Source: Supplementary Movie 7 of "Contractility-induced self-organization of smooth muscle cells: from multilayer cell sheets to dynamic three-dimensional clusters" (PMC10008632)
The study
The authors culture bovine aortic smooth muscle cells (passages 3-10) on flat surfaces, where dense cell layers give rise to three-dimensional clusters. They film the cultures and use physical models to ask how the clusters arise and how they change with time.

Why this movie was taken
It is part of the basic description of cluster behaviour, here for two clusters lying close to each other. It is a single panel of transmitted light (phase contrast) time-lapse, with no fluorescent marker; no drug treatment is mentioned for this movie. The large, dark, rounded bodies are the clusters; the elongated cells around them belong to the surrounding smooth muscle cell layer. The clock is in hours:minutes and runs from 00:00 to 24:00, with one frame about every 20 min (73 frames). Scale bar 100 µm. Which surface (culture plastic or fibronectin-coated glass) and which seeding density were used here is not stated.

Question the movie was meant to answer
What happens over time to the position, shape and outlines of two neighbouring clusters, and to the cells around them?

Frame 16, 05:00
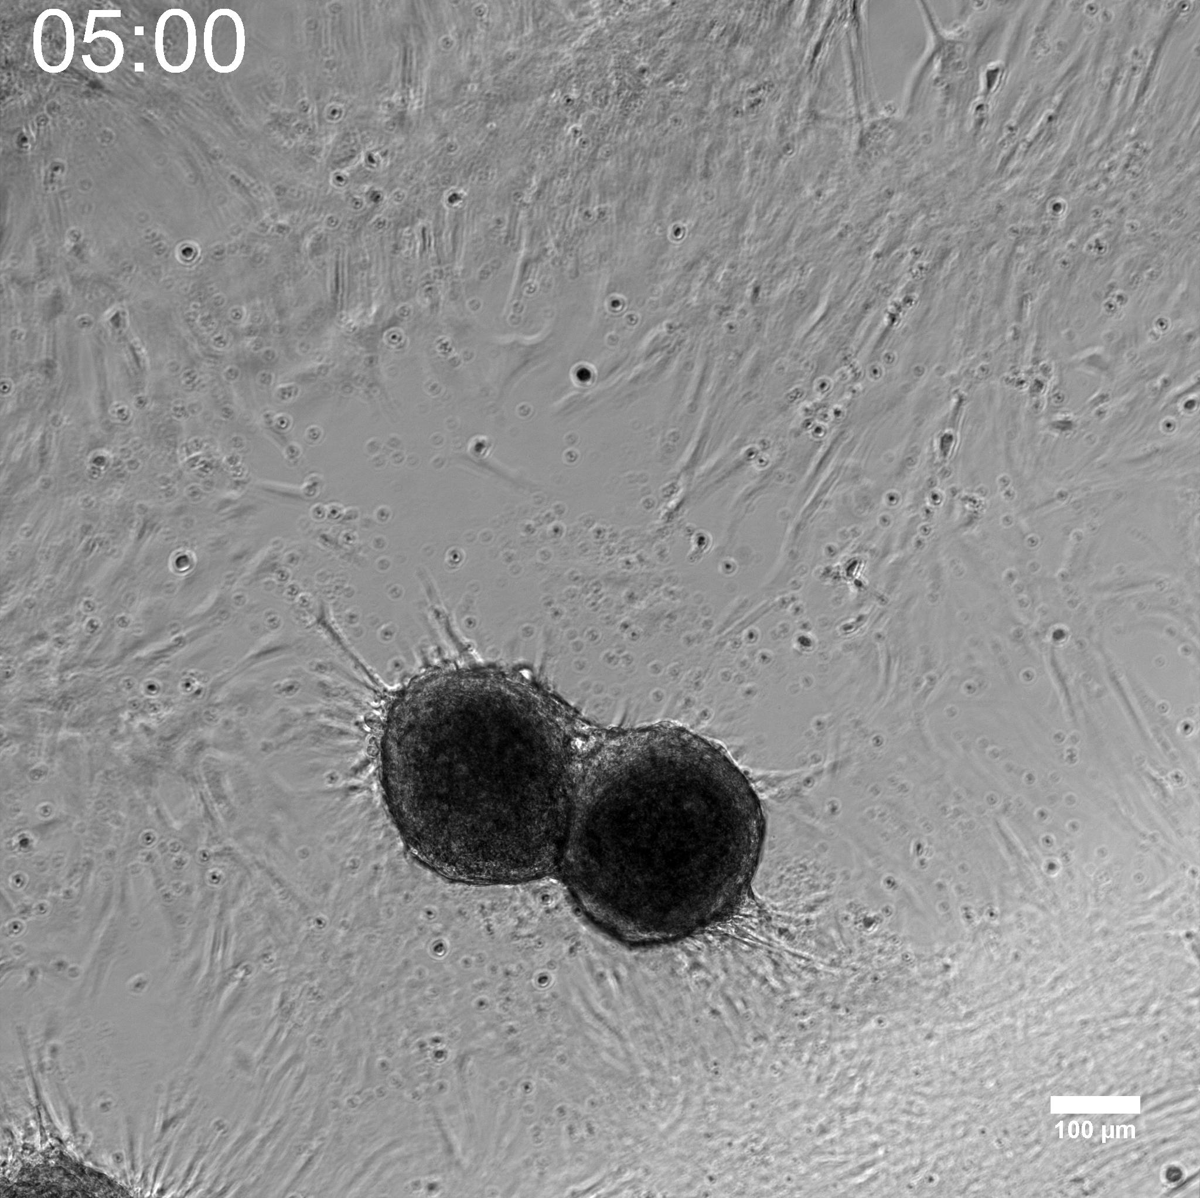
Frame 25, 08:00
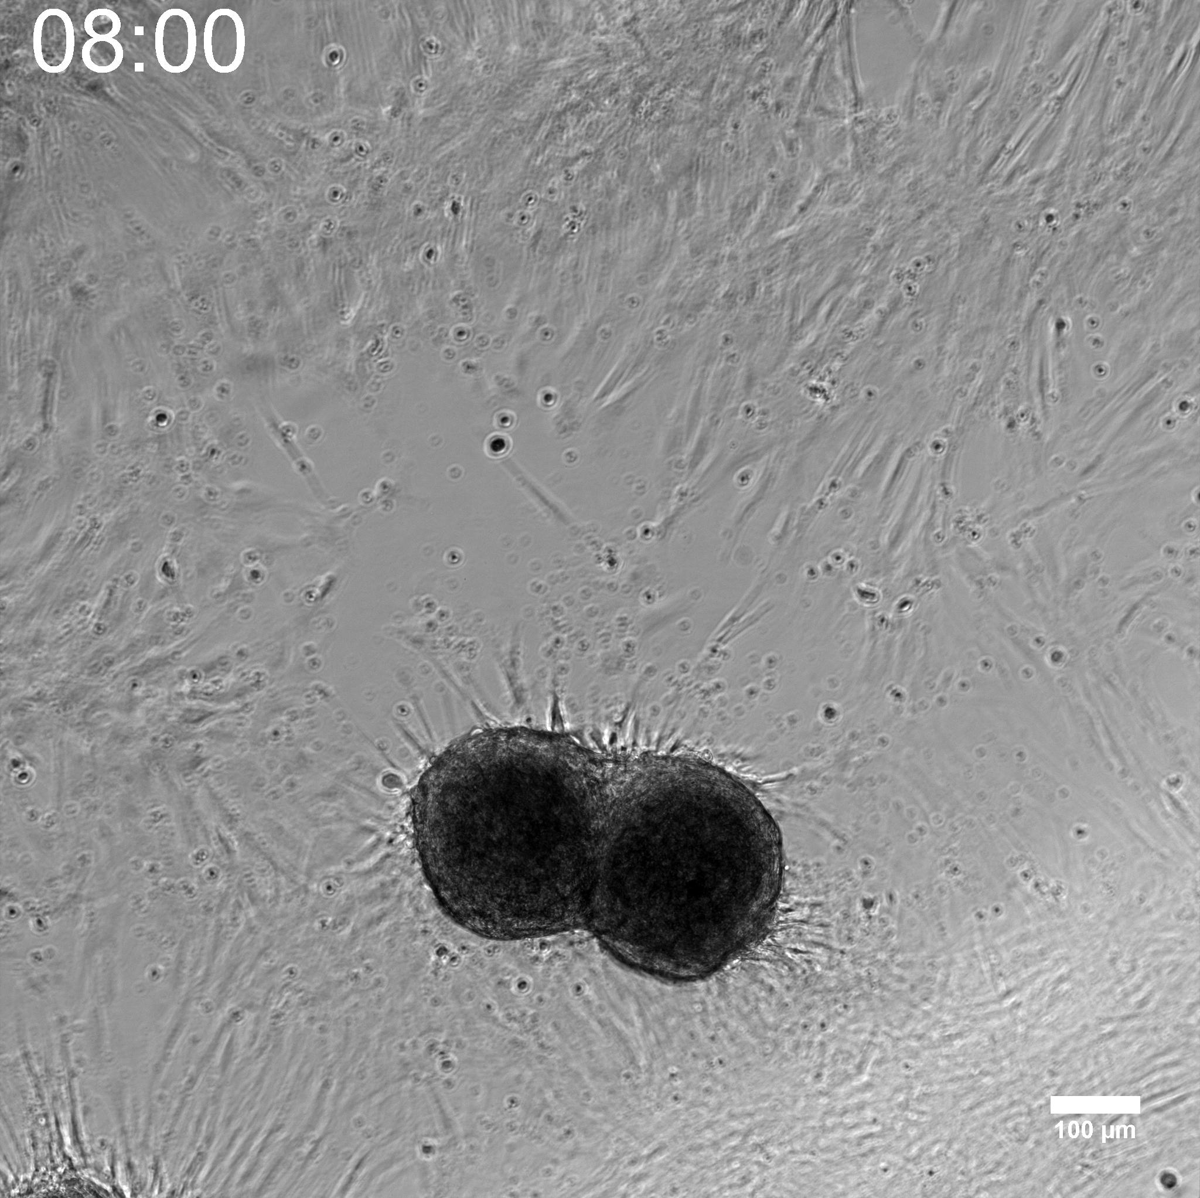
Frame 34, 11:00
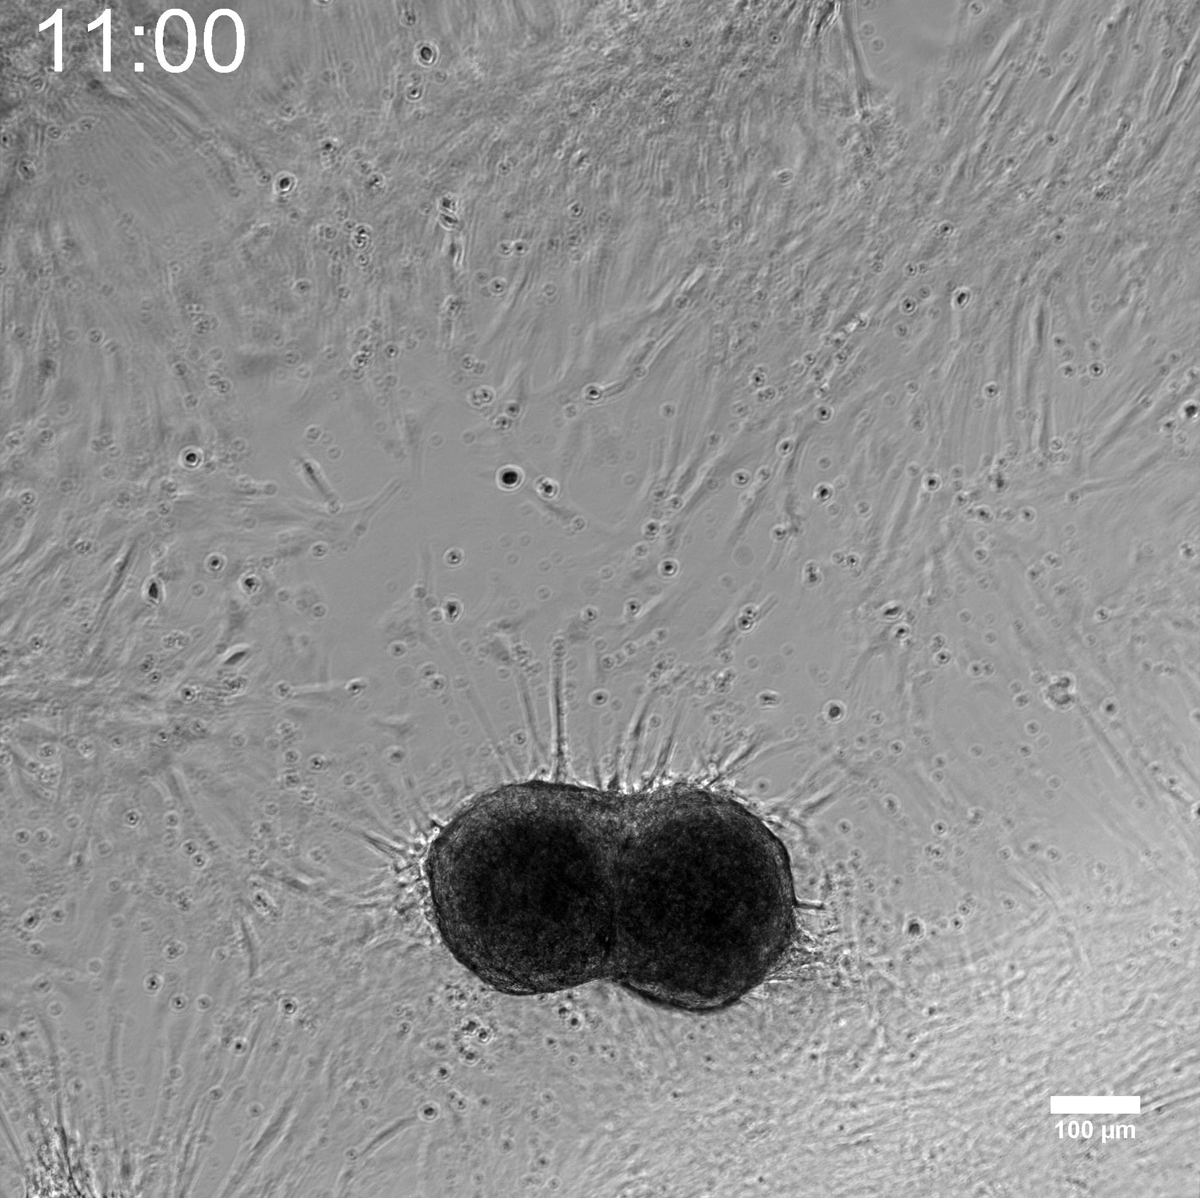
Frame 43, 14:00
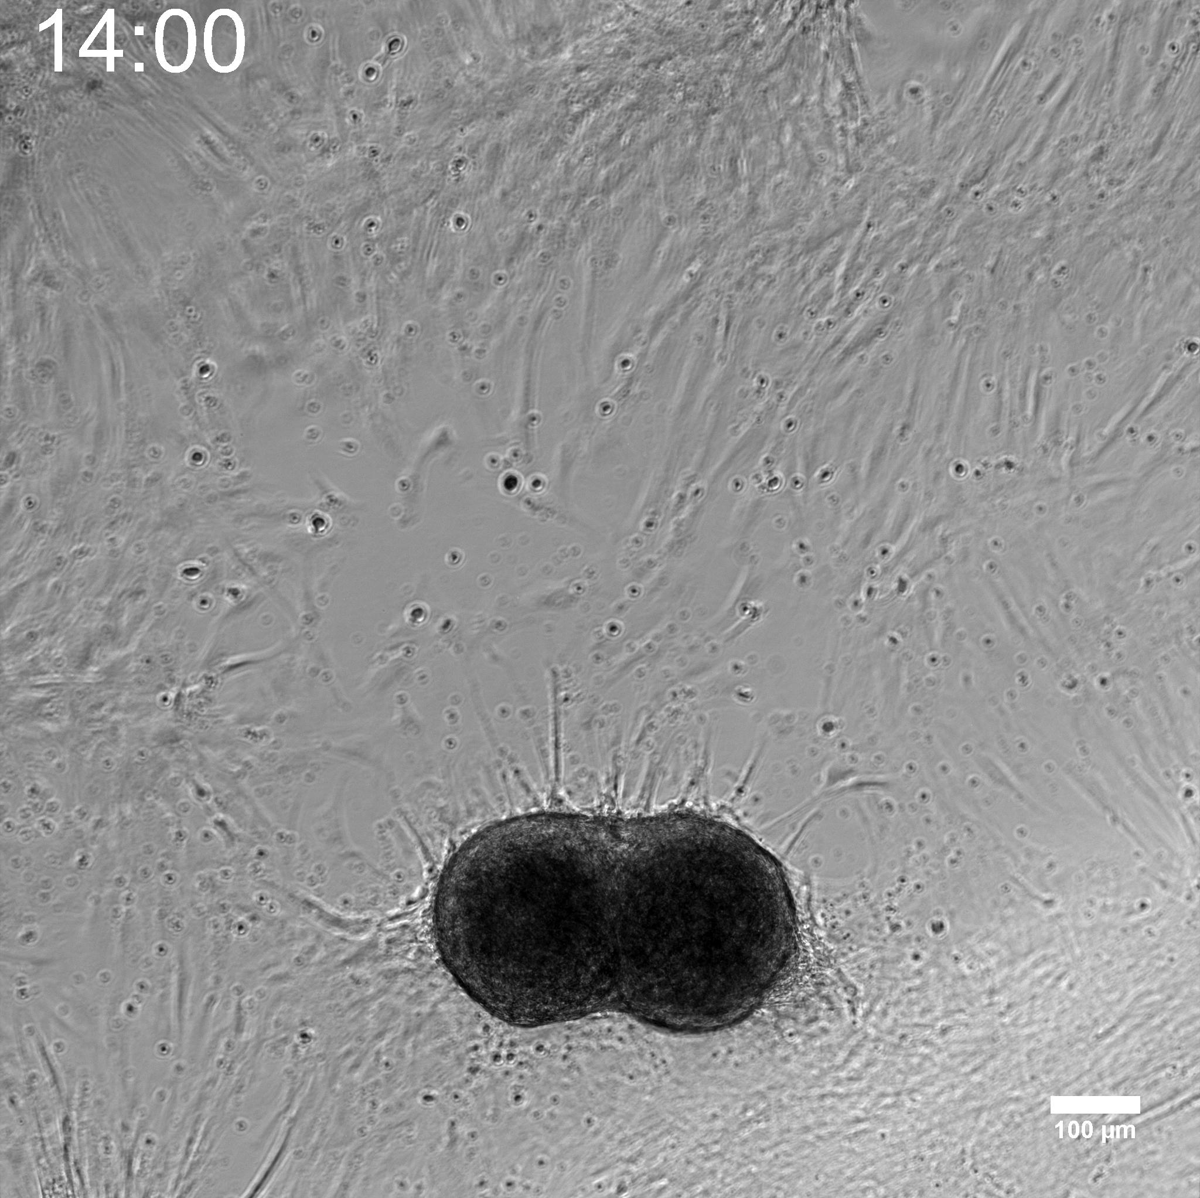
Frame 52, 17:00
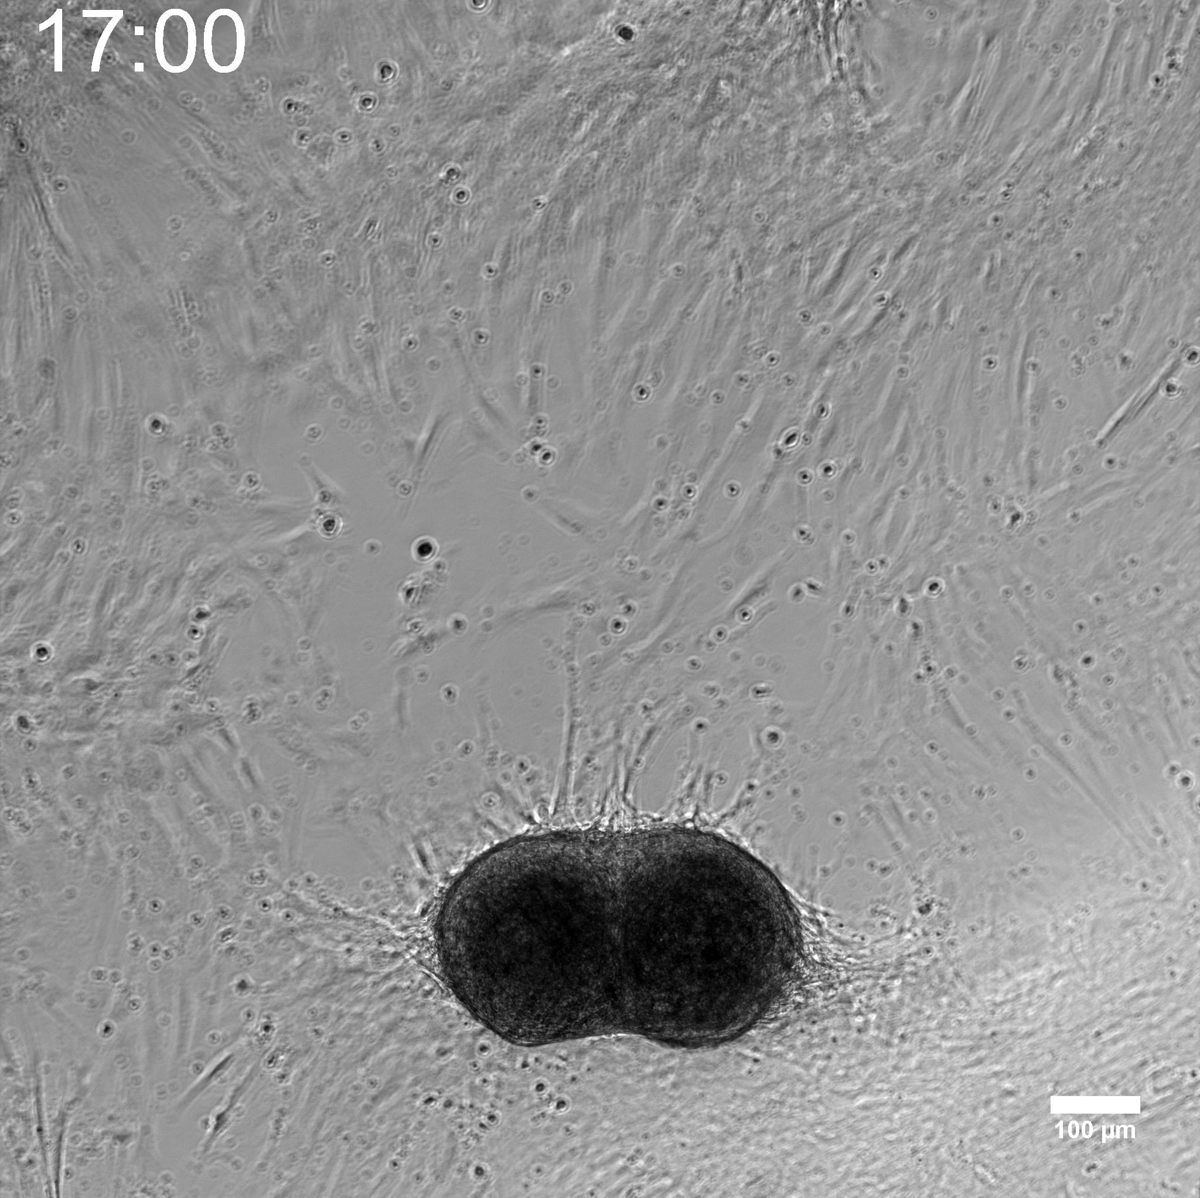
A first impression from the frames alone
Fused pair travels for hours with its visible processes mainly behind and beside it, and a smooth leading rim. Seen: from about 05:20 the pair keeps moving toward its former anchor side. The leading rim of the ovoid cluster is smooth, with few or no visible strands ahead. Straight processes multiply on the trailing rim, with others at the two flanks. Known: migrating cell groups usually place protrusions and traction at the front. Inference: the drive may come from the basal contact zone, from the two flank meshes pulling obliquely, from contraction of the out-of-focus layer underneath, or from rolling. Trailing processes would then be stretched brakes. The notes call it pull from the surviving anchors, but no load-bearing anchors are clear on the leading rim after the early recoil.

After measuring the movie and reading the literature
Fusing cell clusters drift toward the dense layer
In one film, two fusing muscle-cell clusters that tear loose on one side creep for hours toward a dense cell layer, with strands mostly behind and beside them after the first few hours; what pulls them was not measured.

No force, basal-plane or cutting data exist for this film, so what drives the pair is inferred, and it is one pair.

The first reader saw a fused pair of smooth muscle clusters travel for hours with strands behind and beside it and a smooth front. The travel is real: 148 um between frames 17 and 52, slowing from about 20 to 6 um/h, against a still background.

The strand asymmetry is partly as described. From about frame 26 radial texture is clearly stronger behind and at the flanks than in front. Before that, in frames 17-25, the pair moves down and to the right, where the right cluster has a sharp fan of strands. Flattening the background shows a broad fan of cells ahead of it up to about frame 27. Only one of the two clusters has a smooth front throughout. The front lies over a cell layer and the rear over bared substrate, so strands are easier to see behind.

In frames 26-41 the layer ahead shifts toward the advancing pair, opposite to the pair's motion (92% of 196 overlapping vectors inward; none net behind). That fits attachment to the layer in front, so a smooth rim need not mean an unanchored front. Against it, the flow is weak while the pair is fastest and absent late although the pair still creeps, and the lower-left layer moves away. Flank or basal pull may therefore drive the later motion.

The rear strands are not simply stretched leftovers. The rim is bare after the recoil (frame 13), strands appear from about frame 18-22, and a faint lamella edge creeps outward (one kymograph by eye). Whether they brake the pair is untested.

The pattern is not general. It recurs in Movie 9, which appears to be the same pair later, but in 0 of 3 independent movies: Movie 5 has more strands in front, and Movies 4 and 6 barely move and have strands all round.

The source paper already offers the mechanism: clusters between cell-rich and cell-free zones are pulled to the cell-rich side by contraction, often across their long axis. It shows stretched cells behind a moving aggregate and monolayer motion opposite to aggregate motion. This pair moves nearly across its axis only later. What remains is a description of regrowth at the freed rear in one pair, not seen in Movie 5. Overall: real motion, an overstated smooth front, and an ordinary explanation.

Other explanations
1. Drive from flank meshes or the basal zone (about 25% as the main late drive). For: after frame 34 the sectors at 10 and 170 deg are strong, the leading arc has negative anisotropy, and motion goes on after the inward flow ahead has stopped. Against as sole drive: the fan ahead until about frame 27 and the inward flow in frames 26-41.
2. The layer contracts by itself (about 15%). Passive carriage would move both the same way; in frames 26-41 they move oppositely. Contraction pulling through a front attachment is not excluded and overlaps with the main explanation.
3. Rolling (under 10%): not tested; the two-lobed outline persists and the axis rotates in plane by about 19 deg.
4. Rear strands as passive stretched brakes only: partly against, since the rim is bare at frame 13 and strands and a lamella edge then grow out. A braking role is untested.
5. Shape relaxation or drift (under 5%): both edges advance, background still.
6. Background hiding front strands (about 50% as a contributor): the fan ahead became clear after flattening.

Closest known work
Nearest, opened: PMC10008632 (source paper). Same cells, same mechanism (pull toward the cell-rich side, stretched cells behind a moving aggregate). Left as new: only a description of regrowth at the freed rear of one fused pair. PMC12822358 (opened, passages): mesenchymal neural crest clusters have rear contractility but protrusions and highest traction at the front; different drive. PMC13248798 (opened, passages): cell-microgel assemblies with modelled self-propulsion; not this asymmetry. PMC8786814 and PMC11285874: abstract openings only, not opened. Searches: checks.

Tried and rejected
Whole-quadrant phase correlation mixed real layer motion with drift; replaced by local PIV. One-frame PIV was noisy from debris; repeated over 1 h and by block tracking, where blocks at x 550-750, y 1060 are unreliable late because debris and the cluster enter. Brake-only reading rejected because strands grow from a bare rim. General rule 'processes behind' rejected: 0 of 3 independent movies. The first measurement of other movies returned nothing and was redone. Orthogonal travel is only partly met: 31-51 deg from the long axis at frames 13-25, 62-84 deg later. Rolling and traction not tested.

